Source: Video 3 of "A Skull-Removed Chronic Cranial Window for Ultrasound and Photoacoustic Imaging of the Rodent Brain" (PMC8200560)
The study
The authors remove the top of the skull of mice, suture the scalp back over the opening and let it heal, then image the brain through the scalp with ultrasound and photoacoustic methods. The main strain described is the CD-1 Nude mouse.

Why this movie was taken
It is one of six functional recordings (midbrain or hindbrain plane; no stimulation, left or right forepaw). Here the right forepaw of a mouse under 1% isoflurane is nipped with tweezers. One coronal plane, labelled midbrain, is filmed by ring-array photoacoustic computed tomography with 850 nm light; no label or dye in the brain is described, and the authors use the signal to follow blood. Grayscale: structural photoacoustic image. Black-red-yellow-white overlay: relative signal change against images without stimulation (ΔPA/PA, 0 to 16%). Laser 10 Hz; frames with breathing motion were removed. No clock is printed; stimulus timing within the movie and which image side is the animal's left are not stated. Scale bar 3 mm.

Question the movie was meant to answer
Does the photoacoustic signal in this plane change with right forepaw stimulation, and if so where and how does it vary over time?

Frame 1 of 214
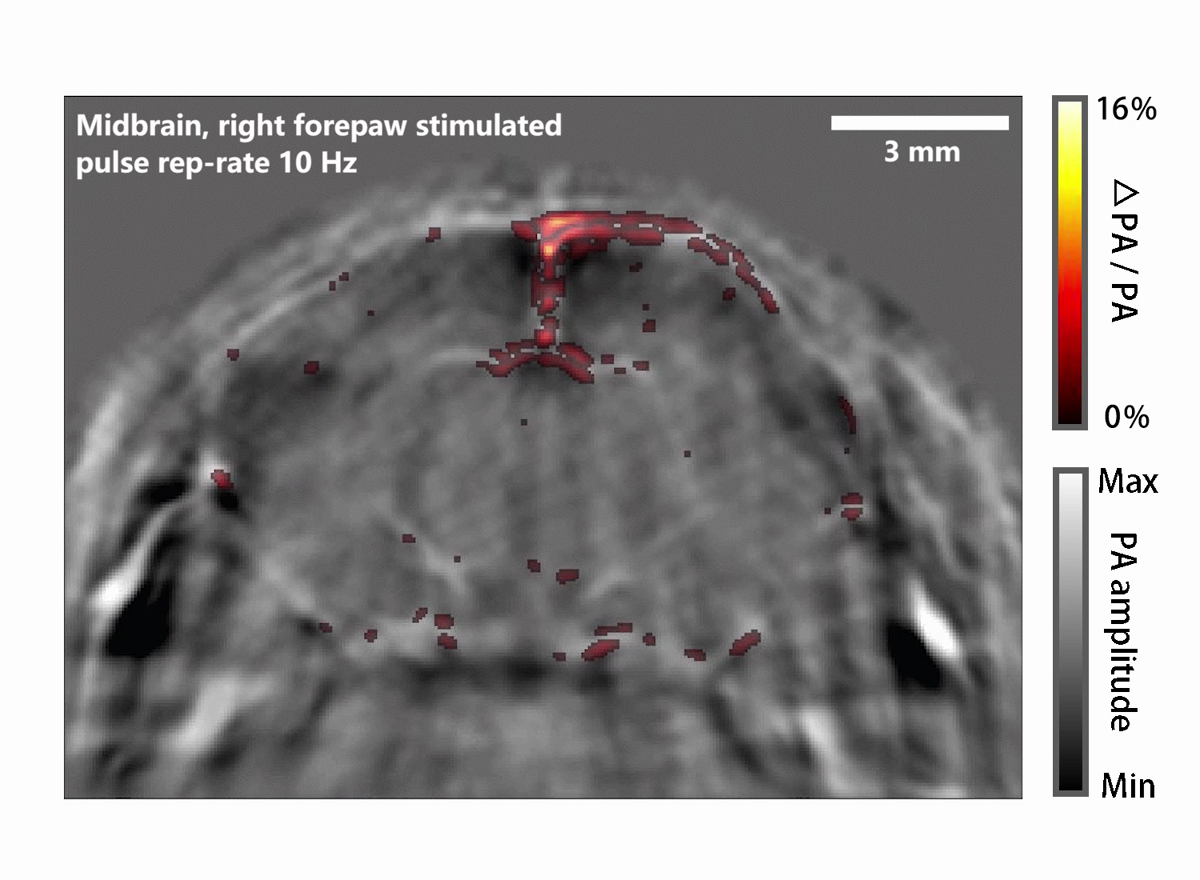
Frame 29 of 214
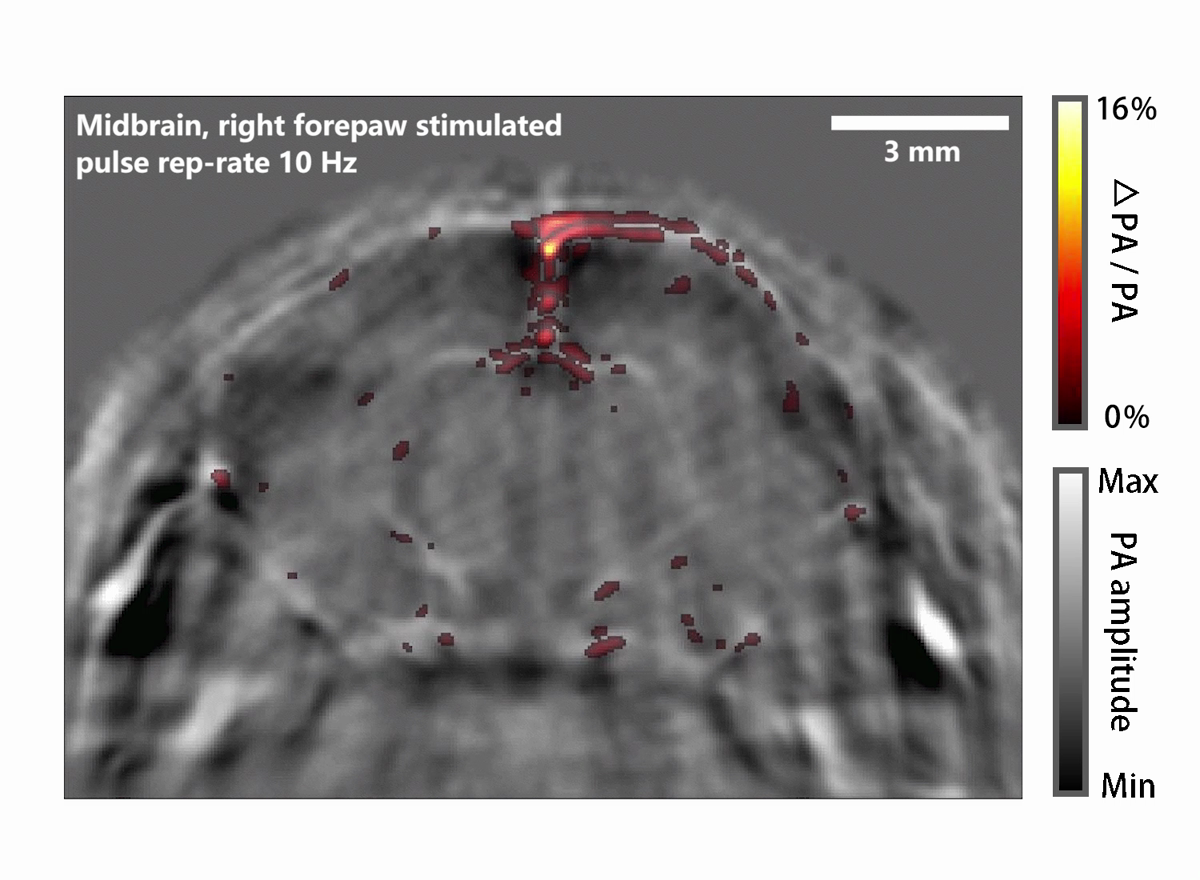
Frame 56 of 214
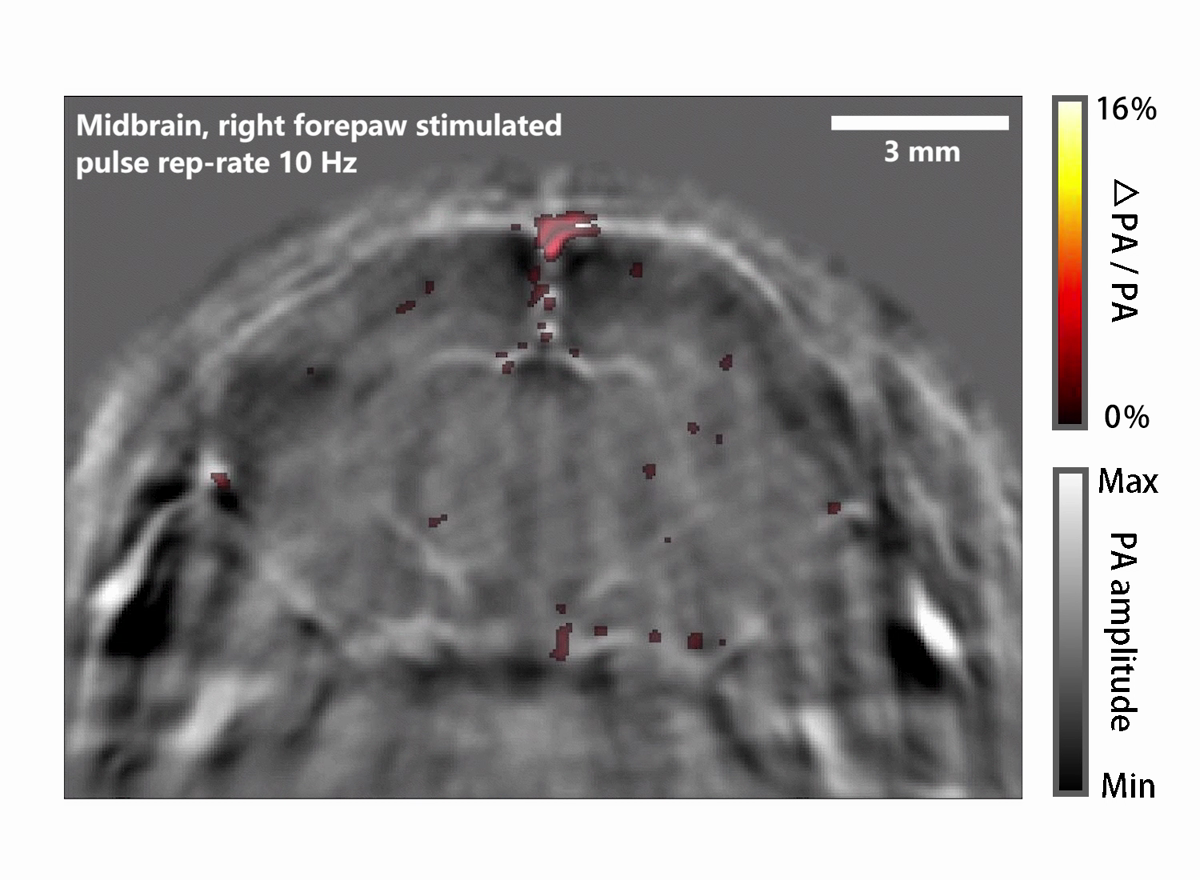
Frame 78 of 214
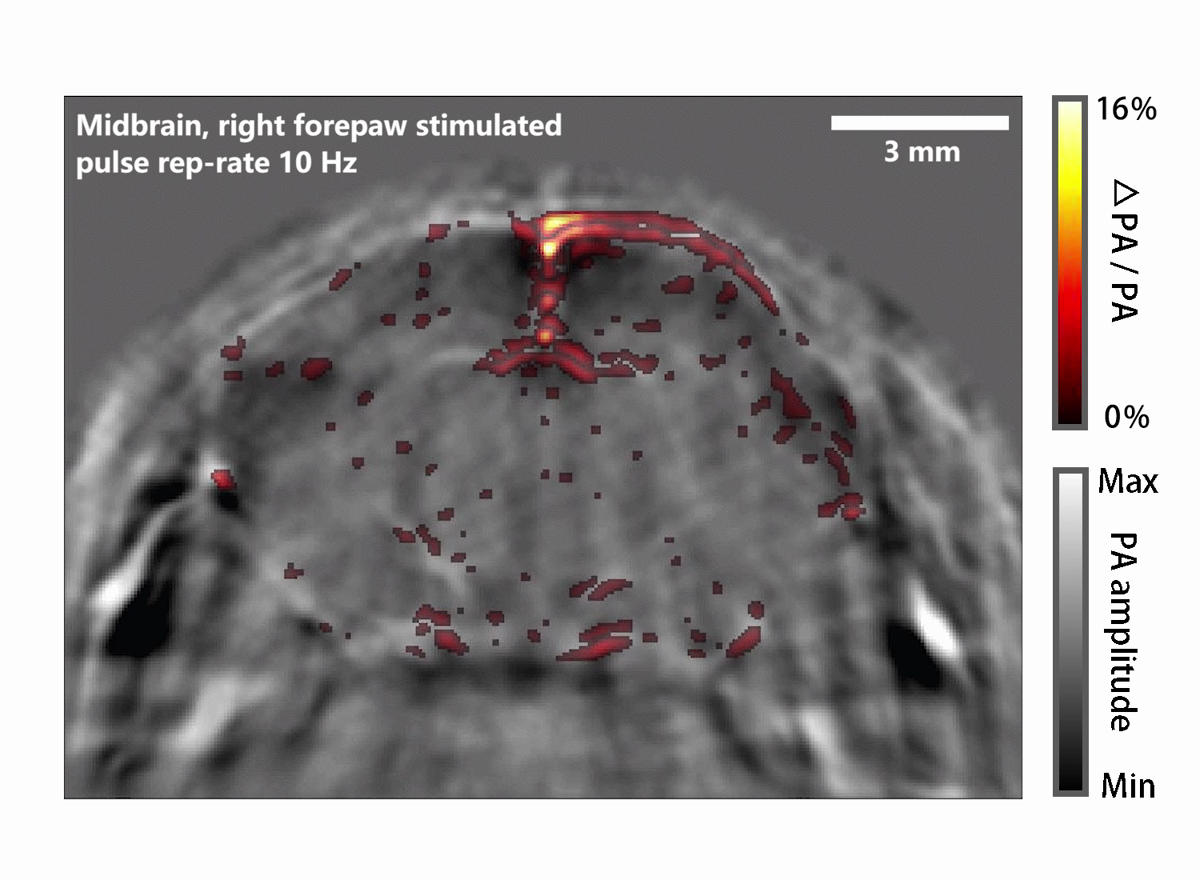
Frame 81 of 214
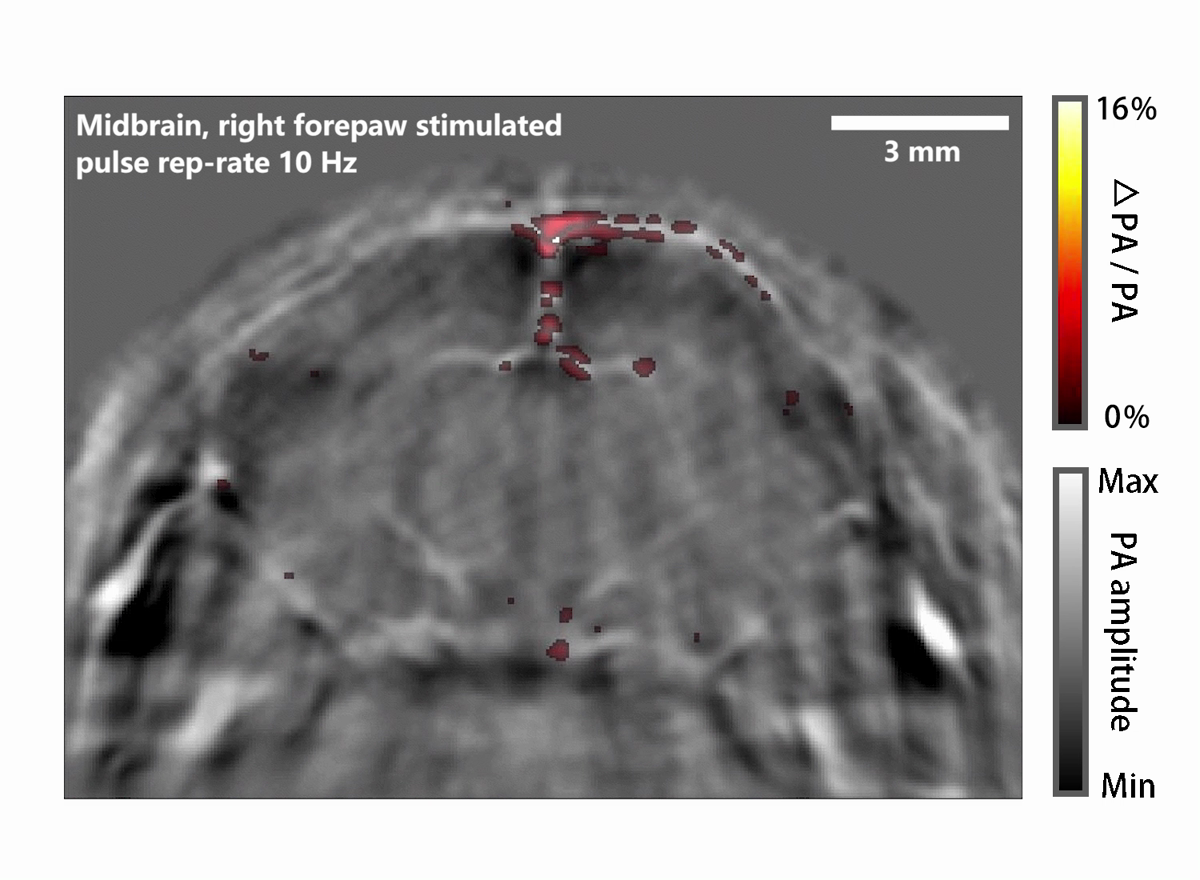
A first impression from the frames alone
The dorsal blood-signal rise stays on one hemisphere at almost every amplitude and switches hemisphere with the nipped paw. Seen in frames: from frame 1 the rise runs from the sinus along one hemisphere's dorsal surface. It keeps that side through weak phases (81, 163) and surges (78, 164, 194, 202). The opposite dorsal surface carries only isolated patches although its structural signal looks similar. Notes record the mirror pattern in the left-forepaw movie, almost no rise without stimulation, and this same side in the right-forepaw hindbrain movie. Established: forepaw input mostly crosses, and active cortex drains into surface veins. Inference: either a lateralized vascular response collected by draining veins outside forepaw cortex, or a small head tilt or body pull from holding one paw. The rise is already present at frame 1 and has no marked onset, so a static offset from the baseline images is a serious rival.

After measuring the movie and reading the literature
One-sided brain signal follows pinched paw, cause unclear
In all three stimulated movies opened, pinching one paw of a lightly anaesthetised mouse brightened mainly one side of the brain scan and the side switched with the paw, as the authors already reported, but whether this is blood or slight movement cannot be settled from these files.

The cause cannot be settled here. The deciding tests, a sham hold of the paw and raw frames that include scalp, are not available, and a shape test added on review did not separate movement from vessel widening in this movie.

The observation itself is firm. Pinching one forepaw should excite mainly the opposite hemisphere. In this right-paw movie the dorsal signal is 7.3 times larger on image right, and larger there in 81 of 82 distinct updates. The left-paw midbrain movie reverses it (ratio 0.27; 79 of 88 updates on image left), less firmly in weak frames. The right-paw hindbrain movie keeps image right (5.3; 80 of 81 scored). Two resting movies carry about 0.4% and 3% of the matching right-paw signal per update. That is 3 of 3 stimulated movies on the expected side, with the number of mice unstated.

It is already published. The paper says the contralateral side lit up and plots left and right cortex for both planes and all conditions. My sides agree with its labels; I have no independent mark of the animal's left.

Several features are awkward for a plain blood response. Intensity swings between near zero and maximum, with no memory between updates in 2 of 3 stimulated movies; Video_6 does have memory (0.47), and resting movies lack it too. Brightening follows vessel edges more than vessel brightness: a simulated small vertical shift beats brightness in 73 of 82, 66 of 83 and 68 of 75 updates. Published paw-evoked total haemoglobin peaked near 21 s, and responses under isoflurane were very small.

Other measurements go against simple movement. Simulated vessel widening fits this movie as well as a shift (0.60 each; the shift wins only 33 of 82 updates), although the shift wins in the other two. A uniform vertical shift would light both sides almost equally, which is not seen in any of the three. Structural differences between runs did not predict the overlay, and fitted rotation was 0.12 degrees. Both edges of the dorsal line are lit in this movie only. A sideways offset of about 54 micrometres between left- and right-paw pictures shows only that head position differed between runs.

The static-offset rival fails in its simple form: the active side nearly vanishes in 12 of 82 updates.

I put movement with tilt or one-sided deformation at about 45%, a mainly vascular response at 30%, and a mixture at 15%. The finding is real, already reported, and of low novelty; the useful remainder is a caution about its published interpretation.

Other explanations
1. Contralateral blood response along surface vessels (authors' reading; about 30%). For: side follows the crossed pathway in 3/3 stimulated movies opened and in the paper's four stimulated plots; near absence at rest; vessel widening fits this movie as well as a shift does; one-sidedness is more than a uniform shift predicts. Against: update-to-update swings to near zero; no marked onset; published paw-evoked total haemoglobin peaked near 21 s (hindpaw, PMC7283916); evoked blood-volume changes under isoflurane very small (PMC7317444).
2. Movement and blood response in comparable parts: about 15%. Cannot be separated here.
3. Constant misalignment with the baseline image, alone: under 5%. Against: near-empty updates in 3/3 stimulated movies.
4. Laser energy, uneven illumination or display scaling: about 5%. For: one map scales; light comes from several fibre bundles around the head (Fig. 2A), so tilt could change lighting. Against: the side switches with the paw, resting movies stay nearly empty, and signal was normalised to an ink tube.

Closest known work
Nearest: PMC8200560 (source; opened). Same one-sided response and switch, plotted; the authors call it proven haemodynamics. Left as new: only the quality check (frame-to-frame swings, edge-following pattern), which gives no new biology.
PMC7283916 (opened, passages): optoacoustic paw stimulation under isoflurane, contralateral dominance; slow response, hindpaw focus, four mice.
PMC9443457 (opened, passages): photoacoustic contralateral hindlimb response, stimulus set to avoid noticeable motion; 20-s blocks.
PMC6646328 (opened, passages): unilateral paw stimulation gives bilateral fMRI responses under isoflurane, unlike here.
PMC7317444 (opened, passages): forepaw-evoked blood-volume change very small under isoflurane.
PMC11286379 (opened, passages): photoacoustic visual responses; little overlap.
Avanaki 2013 and Yao 2015, cited by the source, were not found and not read.

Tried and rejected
A check ran out of memory; a check masked the dorsal midline with the caption box and was redone in a check. Per-frame registration was impossible (still background). Structural differences between runs did not predict the overlay, but those pictures are contrast-scaled and saturated at the sinus. Resting pictures sit about 18 half-resolution pixels away, possibly a cropping difference. Shape templates: shift and widening tie in this movie; symmetric blurring is worse in all three; a displaced-template null reaches 0.49 here (0.29 and 0.13 elsewhere) against 0.60, 0.67 and 0.58, so the fit is least specific in this movie. My earlier claim that edge flanking favours movement is narrowed. A constant offset was rejected. Percentages were not decoded (opacity unknown), and the trace was not matched numerically to Fig. 8C.

